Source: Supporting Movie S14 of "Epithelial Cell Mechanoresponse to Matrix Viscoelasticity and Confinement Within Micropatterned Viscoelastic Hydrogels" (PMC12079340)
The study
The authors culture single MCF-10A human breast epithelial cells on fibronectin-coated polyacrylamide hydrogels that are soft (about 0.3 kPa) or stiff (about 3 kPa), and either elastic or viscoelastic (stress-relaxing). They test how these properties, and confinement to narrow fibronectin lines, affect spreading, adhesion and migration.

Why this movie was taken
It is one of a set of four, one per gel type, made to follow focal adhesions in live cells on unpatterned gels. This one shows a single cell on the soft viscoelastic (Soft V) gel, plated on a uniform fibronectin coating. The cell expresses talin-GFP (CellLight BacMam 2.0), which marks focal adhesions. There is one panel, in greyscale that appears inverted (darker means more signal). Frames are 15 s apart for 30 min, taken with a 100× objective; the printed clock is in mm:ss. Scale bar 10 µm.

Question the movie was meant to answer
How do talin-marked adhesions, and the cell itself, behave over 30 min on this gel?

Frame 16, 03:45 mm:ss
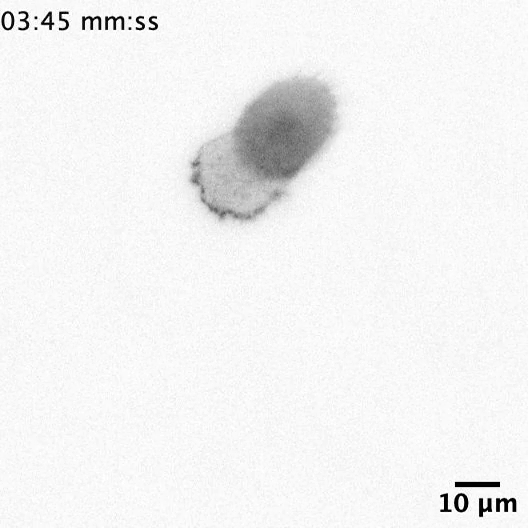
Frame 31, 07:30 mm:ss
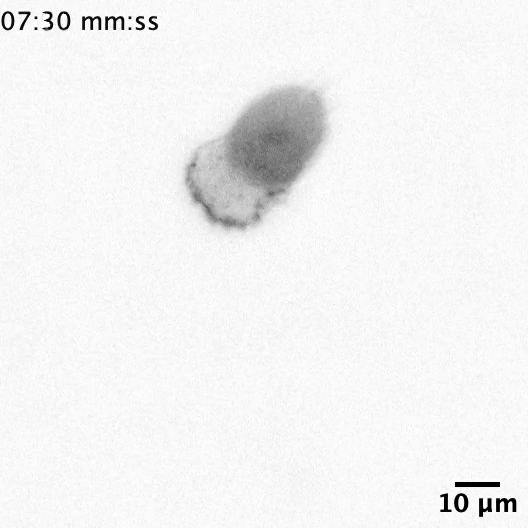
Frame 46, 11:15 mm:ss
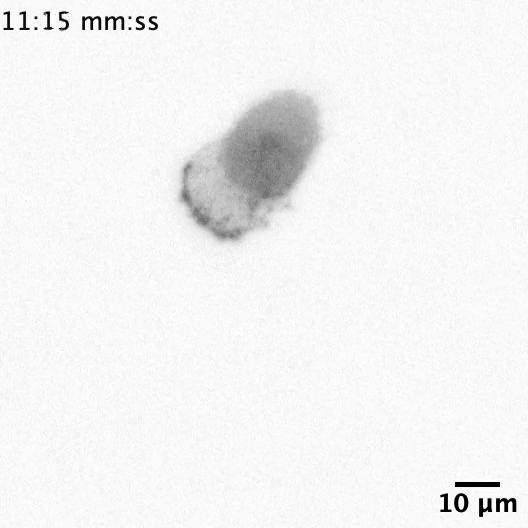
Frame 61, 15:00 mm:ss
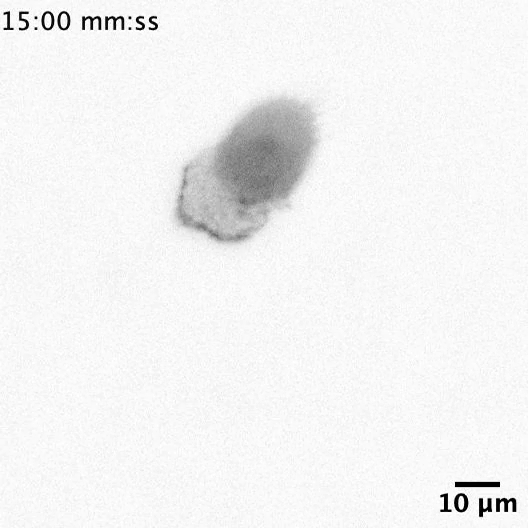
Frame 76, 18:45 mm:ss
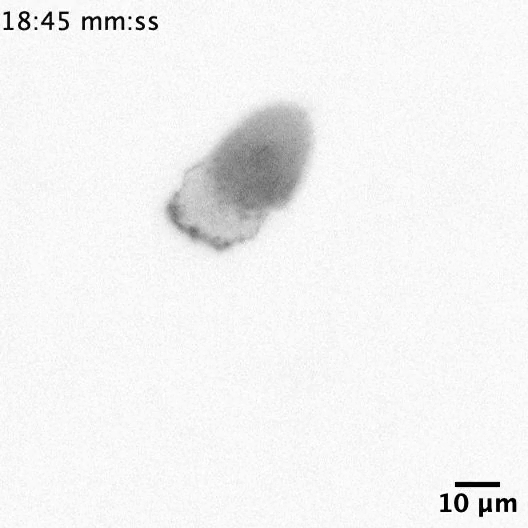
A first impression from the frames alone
A thin flank spike keeps its tip at one spot on the gel for about 8 min while the cell crawls past. Seen: a faint point projects from the flank at about 08:30, is clear by 09:15, and is still recognisable at 11:15, 12:45, 15:00 and 16:15, fading near 17:00. In the close-ups its tip stays within roughly 1 µm of the same gel position. Meanwhile the body advances by several micrometres and the lamella beside it retracts and re-spreads. The notes mention only 'small faint points' that extend and fold back, so this persistence is not described. It appears at least as long-lived as the talin patches, although it carries little talin. Inference: a retraction fibre or filopodium tip may be among the most durable anchors of this cell on a soft, stress-relaxing gel, with durability not tied to talin amount.

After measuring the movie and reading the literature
A flank spike stays put as cell passes
In one filmed cell, a faint point on the side of a crawling breast epithelial cell stayed within about a micrometre of one place for about 8 minutes while the cell slid past it, which looks like an ordinary retraction-fibre-like anchor and was not shown to outlast the cell's bright adhesion patches.

Limits first: this is 1 spike in 1 cell. The tests that would prove an anchor (beads, integrin or membrane label, depth, laser cut) cannot be run on this movie, and 0 of 3 other unpatterned talin movies gave a like-for-like repeat.

The first reader saw a thin point on the flank of a crawling MCF-10A cell that kept its place while the cell moved on. That part holds up. As the lamella beside the body notched inward at about 8 min, a small corner of cell edge pushed out roughly 1 µm, stalled, and stayed. A kymograph along the flank gives one unbroken vertical streak. From frame 36 to 69 the tip scattered with an SD of about 0.3 µm per axis. It crept along the direction of travel at 0.055 µm/min while the body moved at 0.325 µm/min, covering 3.8 µm. It overhung its neck for about 7.5 min; signal remains to frame 85 but merges with the flank after about frame 72. Against a single unchanging spike, the tip stepped in 0.4 µm at frame 60 and contrast then fell by more than half.

Up close it is the outer corner of a thin veil rather than a free hair. The simplest reading is a short retraction-fibre-like anchor, later absorbed as the body slid by. One actin-labelled cell on the same gel type has thin trailing fibres. Attachment is inferred from stillness.

The stronger inference is not supported. The spike is faint (18-25 grey levels, rim patches 125-131) but also very thin, so faintness cannot be read as low talin. Nor was it shown to be more durable: some fixed lamella sites kept patch signal for 41 to 71 frames. Those runs may join successive patches, and the same filter barely sees the spike. Linked patch tracks were mostly short, median 1.25-1.5 min, but that linker is unreliable. The ranking stays open.

The other cells offer no fair test: Stiff V is round and still, Soft E fades, Stiff E has knobs that change shape.

The paper says only that Soft V adhesions are highly dynamic; Figures 2 and 3 show no spike or lifetimes. The nearest known work describes retraction fibres as integrin-anchored and lacking focal adhesion proteins; lateral filopodia without obvious talin and filopodial adhesions on soft polyacrylamide are also reported. What is left is one measured example in a new setting.

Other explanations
1. Two or more spikes in turn at one place: about 10%. For: step and contrast drop near frame 60. Against: unbroken streak and one contour corner at 15 s steps.
2. A spike moving with the cell: about 2%. Refuted by the 6-fold speed difference.
3. A veil held up off the gel, merely appearing still: about 12%. A free flap fixed to a moving body should advance with it; depth was not imaged, so not excluded.
4. Geometry only: the flank lies parallel to travel, so its sideways position is fixed anyway. Does not explain fixity along the direction of travel. About 5%.
5. Stage or gel drift cancelling cell motion: about 1%; no beads to test it.

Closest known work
Nearest: PMC10920918 (opened): retraction fibres are integrin-anchored non-canonical adhesions lacking focal adhesion proteins, left behind by migrating cells. Same: a fixed anchor with little focal adhesion marker. Differs: other cells, direct integrin markers, no soft relaxing gel.
PMC2910478 (opened): some filopodia anchor to the substrate; lateral filopodia show no obvious talin, paxillin or vinculin. Same: lateral protrusion with low talin. Differs: those move sideways.
PMC4167701 (opened): filopodia shaft adhesions stabilise lamellipodia on soft polyacrylamide (7.4 kPa) in fibroblasts. Differs: integrin-rich, leading edge, stiffer gel.
PMC12848116 (opened): filopodial migration on viscoelastic gels with broadly distributed adhesion lifetimes; no single tip in the passages read.
Left as new: only the setting, one measured example in an MCF-10A cell on a 0.3 kPa stress-relaxing gel.

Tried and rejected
Looked for succession of several spikes: none clear, though frame 60 is ambiguous. Looked for residue on vacated gel in time-averaged images: none far from the cell, only short rear spikes. Linked talin patches for lifetimes: median 1.25-1.5 min among tracks of 3 or more frames, which would favour the reader's claim, but the linker breaks tracks and includes body texture; some of its tracks lasted over 19 min. Neither is used to rank the spike. The fixed-site map gives upper bounds only; its dark-spot filter is insensitive to the faint spike (longest run there 34, 20 and 11 frames at thresholds 6, 9 and 12), so patch and spike durations were not measured by one identical method. The Stiff E flank at high contrast: knobs persist and change shape under heavy compression; not used as a repeat.

